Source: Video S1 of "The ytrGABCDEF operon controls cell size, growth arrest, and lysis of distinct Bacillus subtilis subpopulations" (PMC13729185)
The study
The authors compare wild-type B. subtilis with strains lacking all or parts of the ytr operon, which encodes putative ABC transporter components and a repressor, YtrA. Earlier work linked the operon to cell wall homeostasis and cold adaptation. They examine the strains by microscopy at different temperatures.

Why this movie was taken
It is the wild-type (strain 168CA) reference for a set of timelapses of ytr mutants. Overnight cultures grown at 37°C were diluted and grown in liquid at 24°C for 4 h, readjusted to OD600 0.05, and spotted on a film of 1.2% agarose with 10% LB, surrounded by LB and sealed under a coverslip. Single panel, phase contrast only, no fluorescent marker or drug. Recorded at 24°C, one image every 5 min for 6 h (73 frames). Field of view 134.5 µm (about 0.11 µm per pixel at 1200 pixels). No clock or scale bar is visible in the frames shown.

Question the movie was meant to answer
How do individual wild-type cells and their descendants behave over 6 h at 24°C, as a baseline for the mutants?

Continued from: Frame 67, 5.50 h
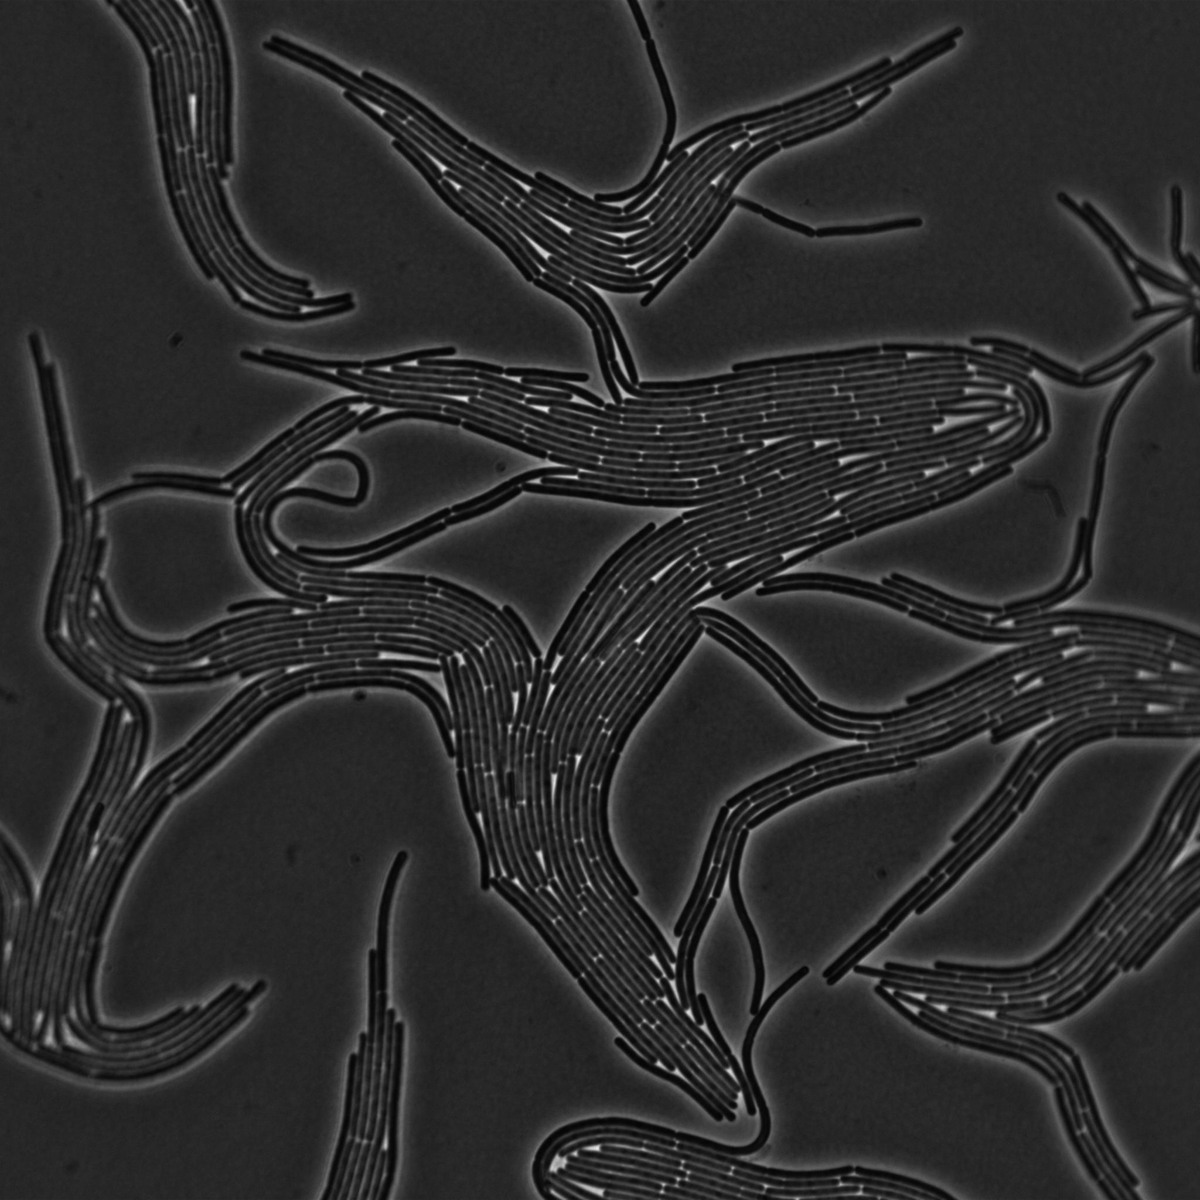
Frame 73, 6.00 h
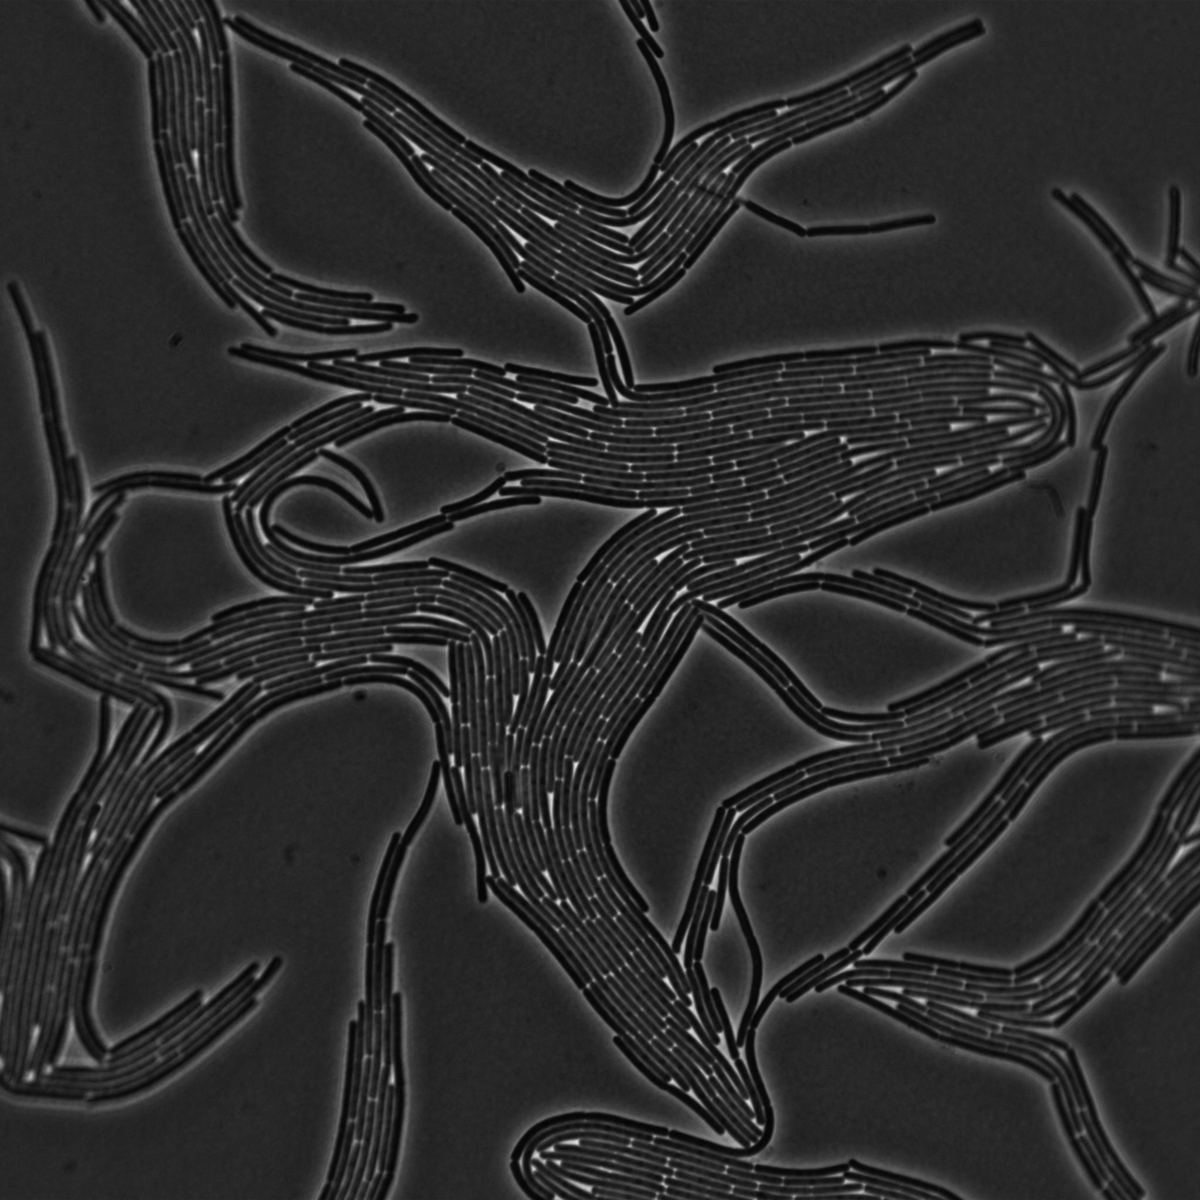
Growth keeps decelerating but does not stop. The outer segment of the topmost bundle's free-ended chain lengthened about 1.18-fold in 30 min, a doubling time near 2 h, and the packed bundles now expand at a doubling time of roughly 4–5 h. The hairpin advances only about 3 µm. Depletion of nutrients or oxygen remains a guess.

Residual elongation still loads and opens septa. The hook folds into an acute V by 5.83 h, confirming a junction there. The inner cells of the far-left curve hinge apart from about 5.67 h, leaving a widening triangular gap. The bottom bundle's leading cell kinks by 5.75 h, meets the central network by 5.92 h, and its sister poles slip past each other by 6.00 h. The topmost bundle also reaches its upper-left neighbour.

Some growth has gone into a second layer. The inner end of the free-ended chain now lies about 4–5 µm across the topmost bundle, over or under cells aligned almost at right angles to it. Short dark cells remain stacked in the shared tail and the far-left bundle, whereas the first dark patch in the central bundle has faded among its neighbours. In other work, *E. coli* microcolonies under agarose also leave the plane as mechanical stress builds, and their visible spread then slows (PMC4208374). Here the overlaps look too local to explain the field-wide slowdown.

The wild-type baseline is therefore elongation at steady width that slows late, division with delayed separation, local escape from the monolayer, and no visible lysis of intact cells.

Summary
Wild-type *B. subtilis* at 24°C grew by lengthening its cell wall at nearly constant width, while septation ran ahead of sister separation. About 17 intact founders (0 h) elongated with a doubling time of 1.2–1.4 h at first, reaching about 0.8–1 h from roughly 1.7 h until about 4.75 h. The early gain probably reflects recovery from dilution and spotting. Sisters stayed joined as chains, then hinged or slipped past each other, so single rods became side-by-side bundles by 2.25 h. Autolysins probably weakened the junctions, and growth against the pad and neighbours then broke them. From about 3 h, continued elongation sheared and folded the bundles, turning the central one into a hairpin (4.08–4.67 h), and joined separate lineages into a network. Between about 4.75 and 5.0 h growth slowed abruptly to a doubling time near 2 h, and packed bundles reached roughly 4–5 h by 6.00 h, perhaps through depletion of oxygen or nutrients. Elongation did not stop. From 4.58 h some cells were forced over or under their neighbours, and no intact cell visibly lysed.

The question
The movie answers the baseline question clearly for lineages and partly for individual cells. Wild-type cells keep elongating, hold their width, divide repeatedly and separate late, without visible lysis, bulging or lasting filamentation. The founders at 0 h, the chains and bundles at 2.25 h, the network at 4.08–4.67 h and the crowded layer at 6.00 h show this. Steady growth is best read from about 1.7 to 4.7 h; after that the colony's own density probably limits it, so late mutant rates should be compared only at similar crowding. Individual cell cycles are less certain: phase contrast often hides new septa, crowding and overlap prevent tracking every descendant, and cells leave the field. This is one field. Mutant differences, and the role of the operon, cannot be judged here.

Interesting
First, growth fell by more than half within about 15 min (4.75–5.0 h), earliest where cells were most tightly packed; the free-ended chain also slowed, but less. I am confident of the drop and unsure of its cause. Oxygen shortage or exhaustion of a preferred nutrient are options, and compression alone is unlikely. An oxygen sensor dye and fresh medium in a flow device would separate them. Junctions also look more closely spaced at 6.00 h than at 4.67 h. Division may continue while elongation slows; elsewhere, this species divides at smaller sizes in poor medium, where UgtP no longer restrains FtsZ (PMC5889556). More visible septa could also explain it, and a membrane dye with FtsZ-GFP would test this.

Second, founders resumed growth unevenly. The shortest took over 2 h to double its length, whereas most founders did so in about 1–1.4 h. Its descendants later grew well as the free-ended chain, which favours slow adaptation over lasting damage, though I am only moderately sure. Following many founders with a ribosomal promoter reporter would test it.

Third, the monolayer yields in two ways. Bundles fold sharply where junctions line up across neighbours (lower-right bundle, by 4.33–4.67 h), and single cells escape into a second layer (central bundle from 4.58 h, topmost bundle from about 5.3 h). I am fairly sure of both, less sure that near-synchronous division sets the weak planes. Septal labelling, confocal stacks and autolysin mutants such as *lytF* would show whether junction cleavage decides which way a bundle yields.

